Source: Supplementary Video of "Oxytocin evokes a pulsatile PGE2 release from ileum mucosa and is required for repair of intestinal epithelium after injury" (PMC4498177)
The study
The authors apply the hormone oxytocin to rat ileum mucosa and to mouse intestinal crypt cells, and give it to mice with intestinal injury, to test what it does to the gut lining and by what signals.

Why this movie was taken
It is part of the test of whether intracellular calcium is involved in the response of the epithelium to oxytocin. Crypts were isolated from mouse small intestine (ileal crypts according to the results text), treated to dissociate the cells, loaded with the calcium dye fluo-3 AM (green, brighter when cytosolic calcium is higher) and filmed by confocal microscopy with 1 µM oxytocin. Single panel. The red printed clock runs from 0.0 to 2561.7 s (about 43 min); with about 442 distinct frames this is roughly 5.8 s per distinct frame. Blue, cyan and yellow boxes stay at fixed positions; they are probably measurement regions, but the text does not explain them. No scale bar is visible. It is not stated whether oxytocin was added before or after the first frame.

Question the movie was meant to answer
How does the fluo-3 signal in crypt epithelial cells behave over time with oxytocin, and is it alike in different cells or regions?

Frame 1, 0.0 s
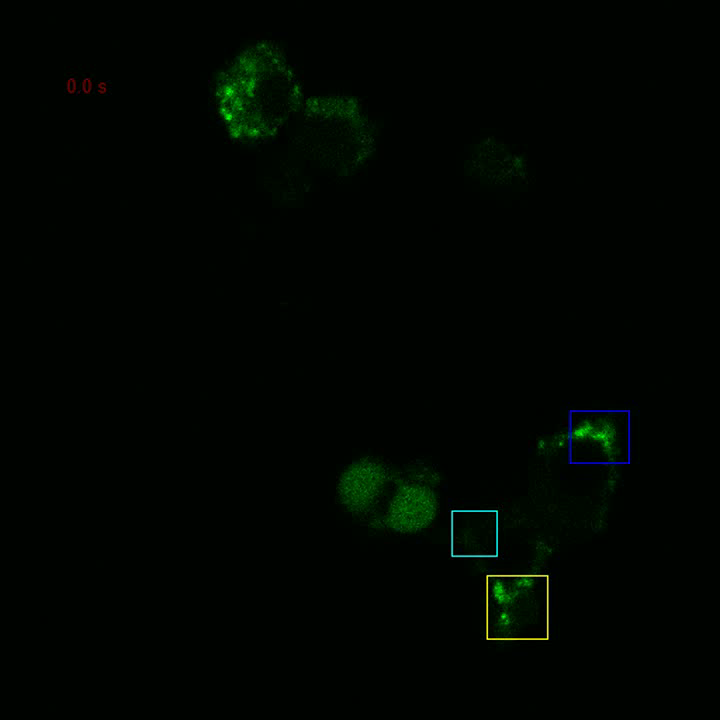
These are epithelial cells from mouse small-intestinal crypts, the pockets where stem and progenitor cells renew the lining and Paneth cells secrete antimicrobial granules. Such cells normally keep cytosolic calcium low by pumping it out or into the endoplasmic reticulum. In other cells, the oxytocin receptor couples through Gq to phospholipase C and IP3, which releases stored calcium and can open entry channels in the plasma membrane. The experiment asks whether 1 µM oxytocin raises calcium here, and whether all cells respond alike.

At clock zero the cells already differ. The large upper cell and the cells at the blue and yellow boxes hold fluo-3 in bright grains and patches, while much of their interior stays dark; the rounded dark area in the upper cell is probably its nucleus. This pattern suggests dye trapped in organelles or secretory granules, which would report those compartments more than the cytosol. Two neighbouring round bodies glow evenly, perhaps dye-filled nuclei or small or damaged cells with raised calcium. The cyan-boxed area is nearly dark, consistent with low calcium or poor loading. Because fluo-3 brightness depends on dye content as well as calcium, these differences do not rank calcium levels; changes within each cell will be more telling. Whether this is a pre-oxytocin baseline is unknown.

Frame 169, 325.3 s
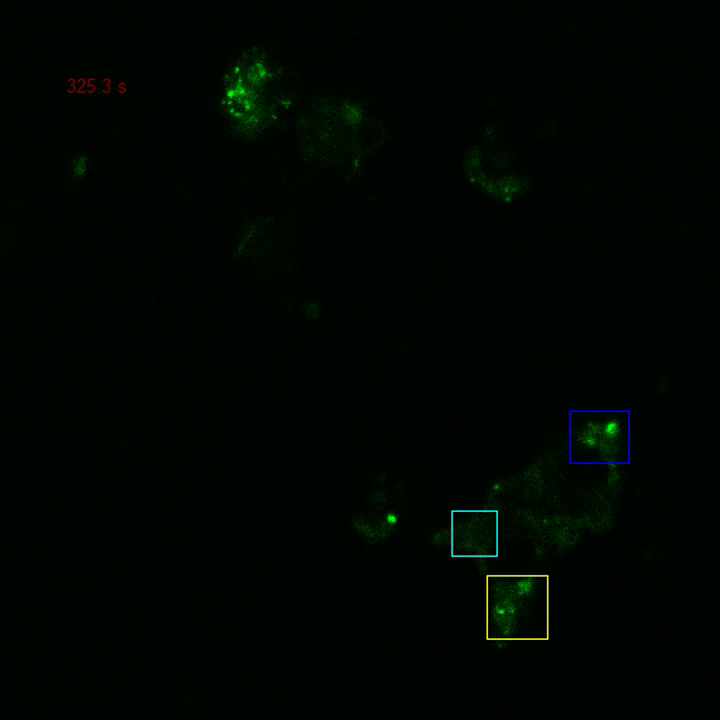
The crypt cells show no shared calcium surge in these first five minutes, only slow, cell-specific changes. In other cells, Gq-driven store release usually peaks within seconds to a minute; no brief spike appears here at one image every 5.8 s.

The two evenly glowing bodies lose their signal most. Fading starts within the first minute, the left body ahead of the right, and by about 4 minutes leaves a faint crescent and one intense grain. That could mean falling calcium or dye leakage, but cells settling through the optical section is at least as likely: faint cells come into view elsewhere, and the upper cell's dark, probably nuclear, area loses its outline.

The blue-boxed, yellow-boxed and upper cells each lose about a quarter of their fluo-3 signal. In the blue-boxed region, scattered grains give way to one dominant spot, while the yellow-boxed patches become finer and more diffuse, perhaps as dye-holding organelles move or regroup. The cyan-boxed area does the opposite: still dim, it more than doubles, and the large cell body beside it gains about half. This may be a slow cytosolic calcium rise, but the changing section prevents a firm reading.

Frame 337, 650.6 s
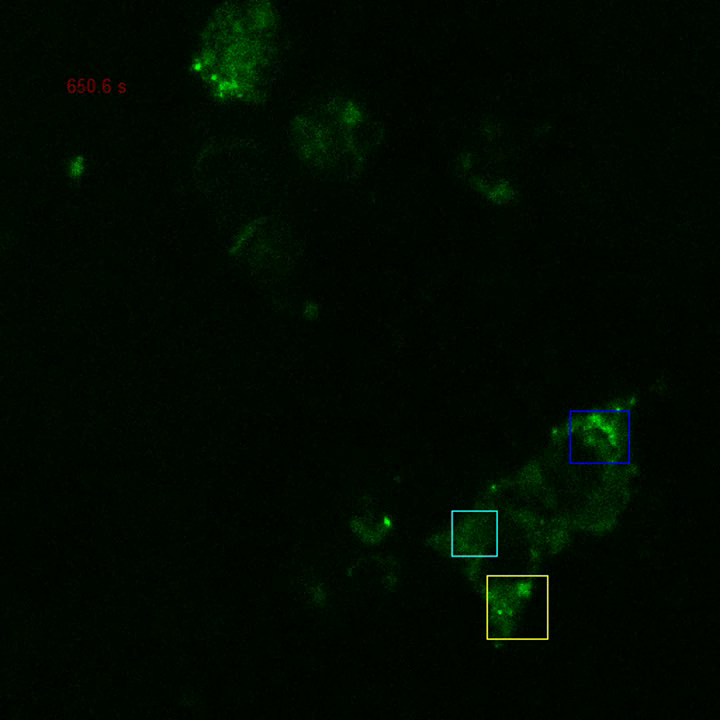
Many crypt cells now brighten together, slowly, mostly after about 490 s. Fluo-3 rises diffusely through the cyan-boxed cell, the attached cluster, the yellow-boxed cell and the round cell beside the upper one. Signal spread through cell bodies fits a cytosolic calcium rise better than granule movement does. Its minutes-long climb could reflect sustained entry through membrane channels or weakening calcium extrusion, rather than one burst of IP3-driven store release, and either could come from oxytocin or from stress in dissociated cells. But the cell-free surroundings brighten too, evenly across the field, and a lone speck away from the cells doubles along with the cyan- and blue-boxed cells. A shared cause such as leaked or newly activated dye, or stronger illumination or detection, therefore competes with calcium.

The response remains uneven: the crescent-shaped cell to the right barely changes, and the intense grain shrinks. In the blue-boxed cell, the grains spread into an arc, probably dye-holding organelles around a dark nucleus or vacuole. The upper cell drifts about half its width away from its neighbours while its grains give way to diffuse signal over a wider profile, from swelling or a new optical section.

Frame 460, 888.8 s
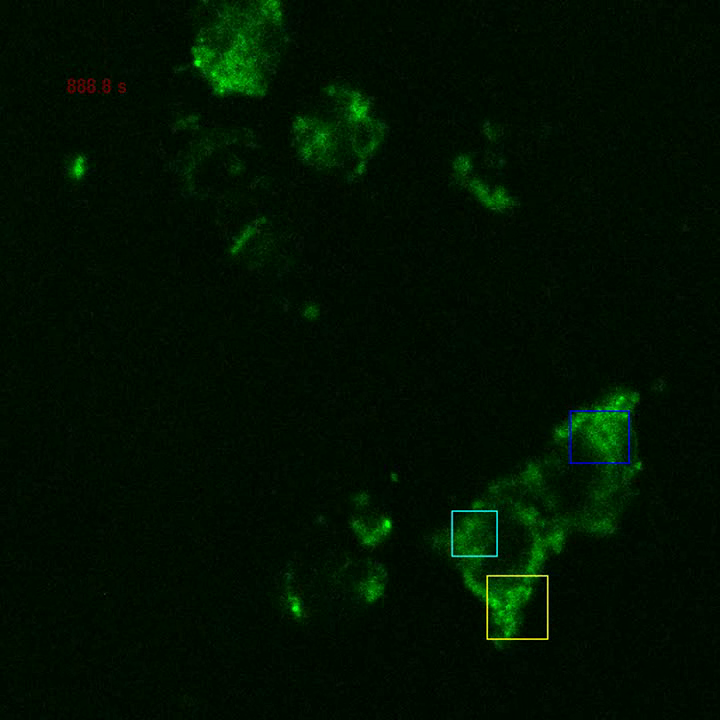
The crypt cells keep raising their fluo-3 signal together, with no peak, decay or travelling wave, and the climb steepens from about 800 s. Above their surroundings, the blue-, cyan- and yellow-boxed cells gain roughly 50 to 85% in four minutes. This still fits calcium entering faster than it is cleared better than a single IP3-driven release, though it does not tie the rise to oxytocin. The crescent-shaped cell now brightens strongly after its earlier flat period.

The lone speck, possibly debris, gains as much as the cells, and the cell-free surroundings keep brightening. A shared optical, detector or dye change could therefore contribute. Yet the faint cell with a bright streak keeps its diffuse signal about level while its streak brightens, so a purely uniform change cannot explain everything.

In the blue-boxed cell, diffuse signal fills in around the arc until it is hard to distinguish. Between the cyan and yellow boxes, bright strands increasingly outline a rounded area that stays dark. Since fluo-3 commonly enters nuclei, this could be a vacuole, a poorly loaded cell or a gap between cells as well as a nucleus. New bright patches in the lower-left cells suggest that settling continues.

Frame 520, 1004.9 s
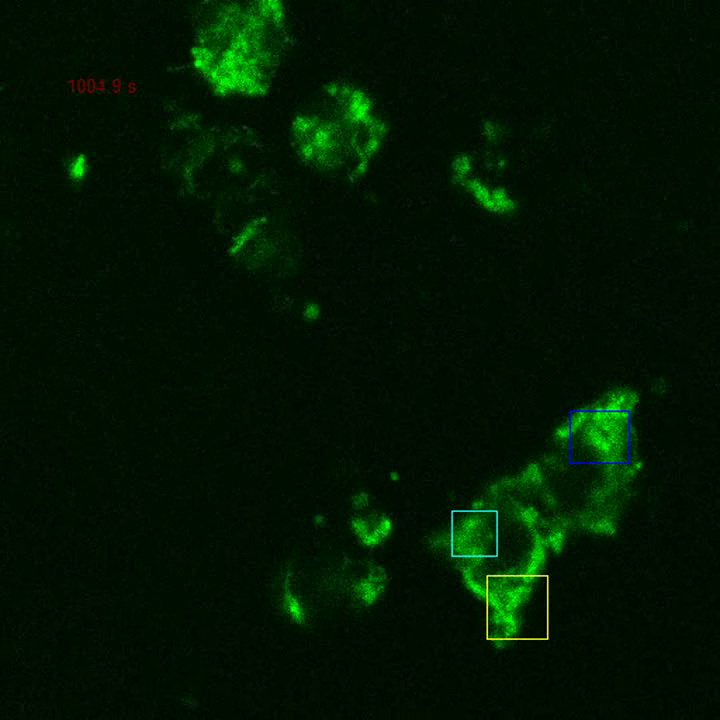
The crypt cells continue their steep, shared fluo-3 rise, which has still not peaked or reversed. Outlines now stay almost fixed while signal grows inside them, so settling explains less of this gain than it did earlier. Sustained calcium entry or failing extrusion remains plausible, whether driven by oxytocin or by the stress of dissociation.

The rise is similar in timing across the cells, and the cyan-boxed cell takes a full part: it gains about 75% in two minutes, as much in absolute signal as the blue-boxed cell and more than the yellow-boxed one, although it started as the dimmest of the three. The faint streaked cell now roughly doubles its diffuse signal. The lone speck away from the cells also gains about 60%, which calcium in living cells would not explain unless it is a cell fragment. The cell-free surroundings rise much less and begin to level off, so a change in overall background is not enough to account for the cells.

The strands around the rounded area between the cyan and yellow boxes intensify while its interior stays far dimmer, so that space probably holds little responsive dye. In the lower-left cells, bright spots lengthen into streaks or even out, perhaps as dye redistributes locally.

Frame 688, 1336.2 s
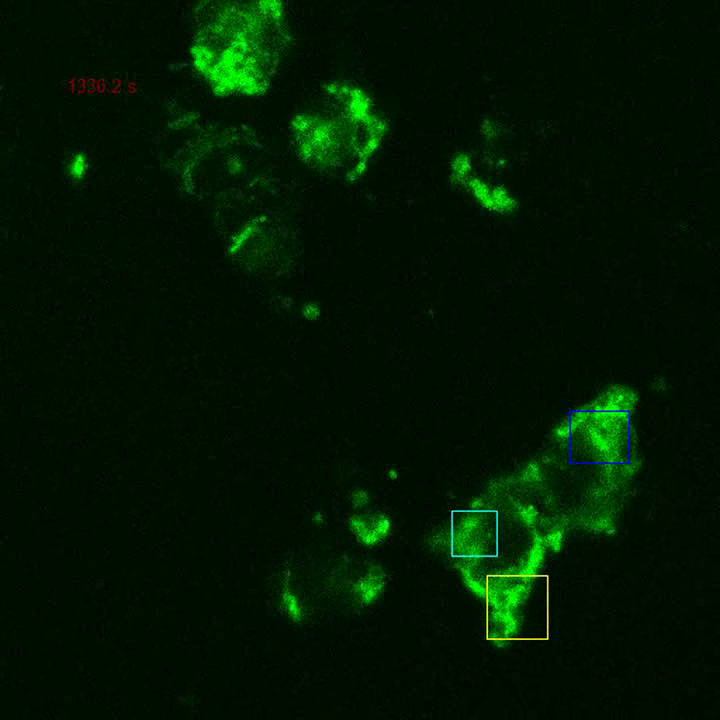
The crypt cells' shared fluo-3 rise now peaks, at roughly 1,120–1,180 s, and part of the group turns downward. The rise passed its halfway point within about two and a half minutes across nearly the whole field, with no direction of spread, so the attached cells did not hand it on as a wave. By 1,336 s the cyan-boxed cell has lost about a third of its peak signal, nearly all it gained since 1,005 s; the blue-boxed cell has lost about a fifth and the yellow-boxed cell a tenth. Calcium clearance may be catching up with entry there.

The fall is not shared. The crescent-shaped cell gains slightly, and the cap on the round cell and the upper cell's dense base hold steady, while the upper cell darkens between its clumps and the bright fold in the blue-boxed cell stands out again. That would fit falling cytosolic calcium around dye held in organelles, but some dense patches are at the top of the display range, which would hide their losses. The lone speck peaks and dims with the attached cells, so a small focus shift remains a strong alternative. The cell-free surroundings stopped brightening at about 1,075 s and barely fall, so a drop in overall illumination or detection does not explain the decline.

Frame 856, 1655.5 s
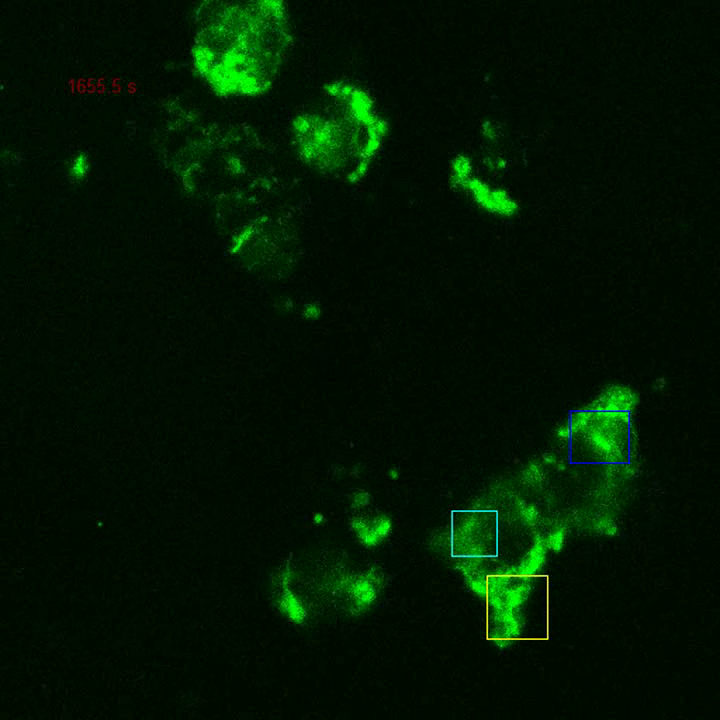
The crypt cells neither keep falling nor start a new shared rise. The attached cells dim until about 1,470 s, the cyan-boxed cell by about a quarter, then recover by 1,655 s to near where they began. In the blue- and yellow-boxed cells fluo-3 stays well above its early level throughout, so if it tracks cytosolic calcium, entry and extrusion may now nearly balance. Dye retained in organelles would also keep them bright.

The lower-left cells gain, both in their patches and in the diffuse signal between them. Much of that gain arrives in about 12 s near 1,560 s, exactly while the cyan-boxed cell drops by about a fifth. At about 1,632 s the cyan- and blue-boxed cells jump up within one image and the lower-left cells dip. The lone speck jumps with the attached cells, and the crescent-shaped cell moves against them. Such abrupt, opposite changes in separate cells point to a rocking optical section more than to calcium, so the dip, the recovery and much of the lower-left gain are probably changes in focus.

In the faint cells beneath the upper cell, smooth arcs break into grains, perhaps for the same reason or as dye-holding organelles move. No wave passes between the attached cells.

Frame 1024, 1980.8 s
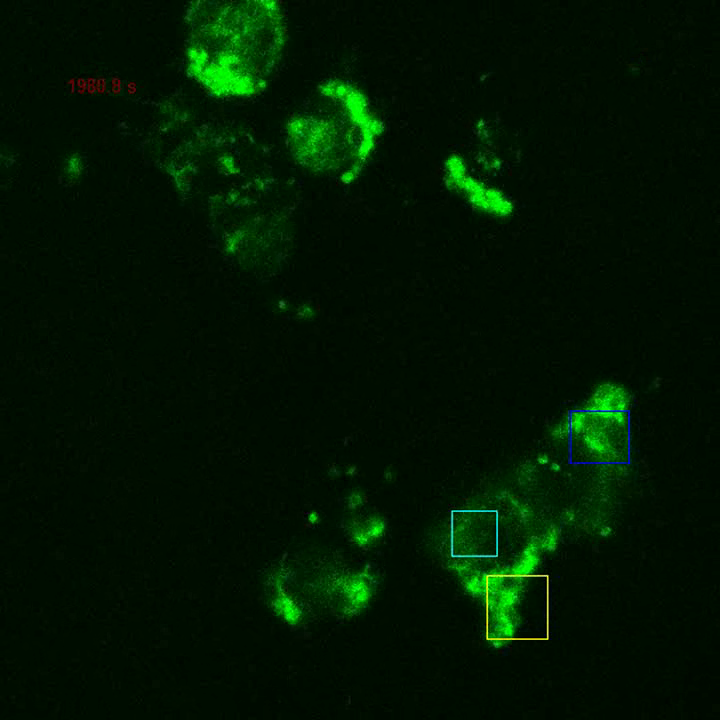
The attached crypt cells hold their plateau until about 1,800 s, then lose fluo-3 signal over the next three minutes. The loss is greatest in the diffuse signal of the cyan-boxed cell, which falls by nearly half, and in the tissue joining it to the blue-boxed cell. The dense patches in the blue- and yellow-boxed cells persist, though dimmed by about a fifth. If the diffuse pool reports cytosol, calcium is probably being pumped out or re-stored faster than it enters, leaving dye held in organelles.

The whole field also slides sideways by a small, equal amount, the sharp streak in the faint upper cell blurs late, and the lone speck blurs to about half its brightness over the same minutes. A focus shift therefore contributes, and may be the main cause. Because the boxes stay fixed, they now cover slightly different parts of each cell.

The decline is not universal: the right-hand crescent-shaped cell and the upper cell's dense base stay bright, and the lower-left cells dip to about 1,800 s and then regain their signal as the attached cells fade. A uniform gain change or bleaching alone therefore fits poorly. That mirror-image timing favours uneven focus over cell-specific calcium clearance.

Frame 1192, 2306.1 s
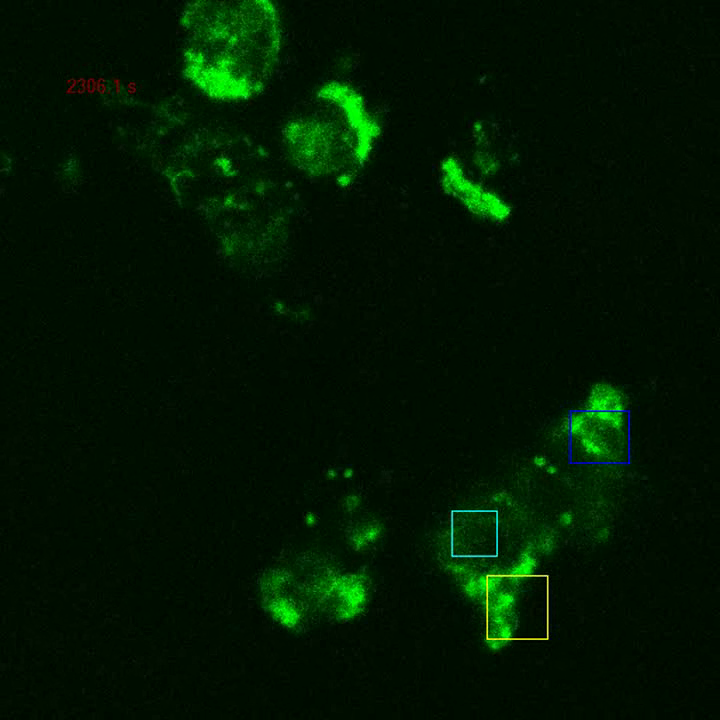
The crypt cells diverge further rather than responding together. The cyan-boxed cell and the tissue joining it to the blue-boxed cell continue their slow loss of diffuse fluo-3, and the strand running into the yellow-boxed cell thins, while dense patches in the blue- and yellow-boxed cells persist. This fits gradual calcium clearance around retained dye; bleaching or leakage would look similar in these cells, but cells that hold or gain signal make field-wide bleaching unlikely.

The lower-left cells do the reverse: they keep gaining, most clearly after about 2,140 s, as their bright patches broaden into lobes and the signal between them nearly doubles. A late calcium rise confined to these cells is possible. However, nearby specks sharpen or vanish, the upper cell's rim becomes crisper, and in the faint cells beneath it the streak shrinks to a blurred spot while a separate hook at their outer edge sharpens, all while the field drifts slightly. A changing optical section is therefore the likelier main cause, and it also weakens the case for cell-specific clearance. No spike, oscillation or spreading wave appears.

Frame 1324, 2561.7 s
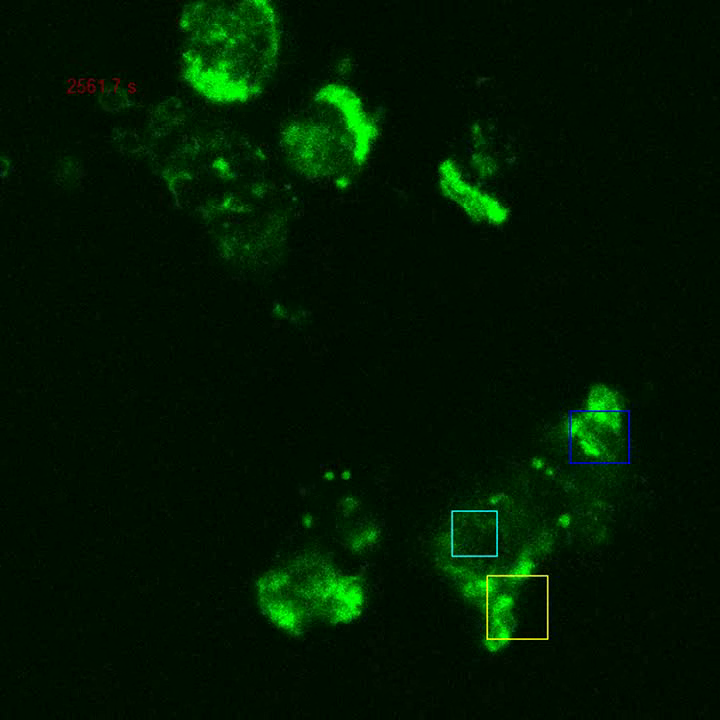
The crypt cells end the movie without a new shared calcium event. The lower-left cells still gain fluo-3 gradually, and diffuse signal now joins their two bright lobes. A slow calcium rise there remains possible, but so does a changing section, because the field keeps drifting and the upper cell's grains and rim sharpen. The cyan-boxed cell stays dim with little further loss, while dense patches persist in the blue- and yellow-boxed cells, so whatever lowered the signal has nearly levelled off there.

Small hollow outlines become clearer at the edge of the faint upper cell. They could be vesicles or membrane blebs, which stressed, dissociated cells often form, newly in focus.

Over 43 minutes, many cells share a slow rise and a peak near 1,120–1,180 s, then diverge. If the rise is calcium, that course fits sustained entry better than a single IP3-driven burst. But a lone speck away from the cells rose and peaked with them, and the cell-free surroundings brightened during much of the climb, so dye or optical changes are not excluded. Without a marked oxytocin addition or untreated control, this movie alone cannot assign the rise to the hormone.

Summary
Epithelial cells from mouse intestinal crypts keep cytosolic calcium low by pumping it out or into stores. Where the oxytocin receptor couples to Gq, as in tear-gland myoepithelial cells, IP3 releases those stores (PMC8626846), and entry channels could prolong the signal. Here fluo-3 starts in grains and patches, probably partly in organelles, and two evenly glowing bodies fade by about 4 minutes. After about 490 s, many cells brighten together, including their diffuse signal. The rise steepens from about 800 s and peaks near 1,120–1,180 s. The attached cells then fall partly, fluctuate around a plateau, and from about 1,800 s lose diffuse signal again, most in the cyan-boxed cell. The crescent-shaped cell holds its signal, and the lower-left cells gain until the end (2,561.7 s). If the signal tracks cytosolic calcium, entry probably outpaced clearance for several minutes. But the cell-free surroundings brighten evenly until about 1,075 s, and a lone speck away from the cells rises and peaks with them, so dye or optical changes could contribute. After the peak, abrupt opposite changes in separate cells show that focus shifts matter.

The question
The movie answers partly. Fluo-3 rises slowly in many cells during the recording, as the 0.0, 650.6 and 1,004.9 s frames show. I saw no sharp spike, regular oscillation or travelling wave at one image every 5.8 s; fast fluctuations after the peak look like focus changes. The timing of the main rise is alike, with nearly the whole field passing its halfway point within about two and a half minutes. Its size is not: from the start to the peak, signal above the surroundings grows about 20-fold in the initially dim cyan-boxed cell, but about 4-fold in the blue- and 3.5-fold in the yellow-boxed cell, where bright grains raise the starting level. Later the cells diverge: the cyan-boxed cell loses about three quarters of its peak, the blue- and yellow-boxed cells stay well above their early level, and the lower-left cells brighten late (1,980.8 and 2,561.7 s). Without a marked addition, an untreated control or a ratiometric dye, the movie cannot show that oxytocin caused the rise or how large the calcium change was.

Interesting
First, fluo-3 becomes concentrated at one side of several cells. The upper cell's scattered grains give way to a dense clump, and its round neighbour and the crescent-shaped cell carry bright caps by 1,980.8 s. These could be secretory granules, as in Paneth cells, or clustered mitochondria or ER. I am confident of the pattern but not its identity; lysozyme staining and organelle dyes in z-stacks would test it.

Second, the lower-left cells brighten while the cyan-boxed cell dims. This could reflect cell types with different receptor levels or calcium handling, but changing focus is likelier, because the two also jump in opposite directions within seconds near 1,560 and 1,632 s. Volume imaging with a ratiometric dye, followed by receptor and cell-type staining, would separate these.

Third, the lone speck and the cell-free surroundings brighten during the main rise. Leaked or newly activated dye, or a change in illumination or detection, could do this. Cell-free wells with dye, a calcium-insensitive reference dye and vehicle-treated cells would show how much of the rise is calcium.

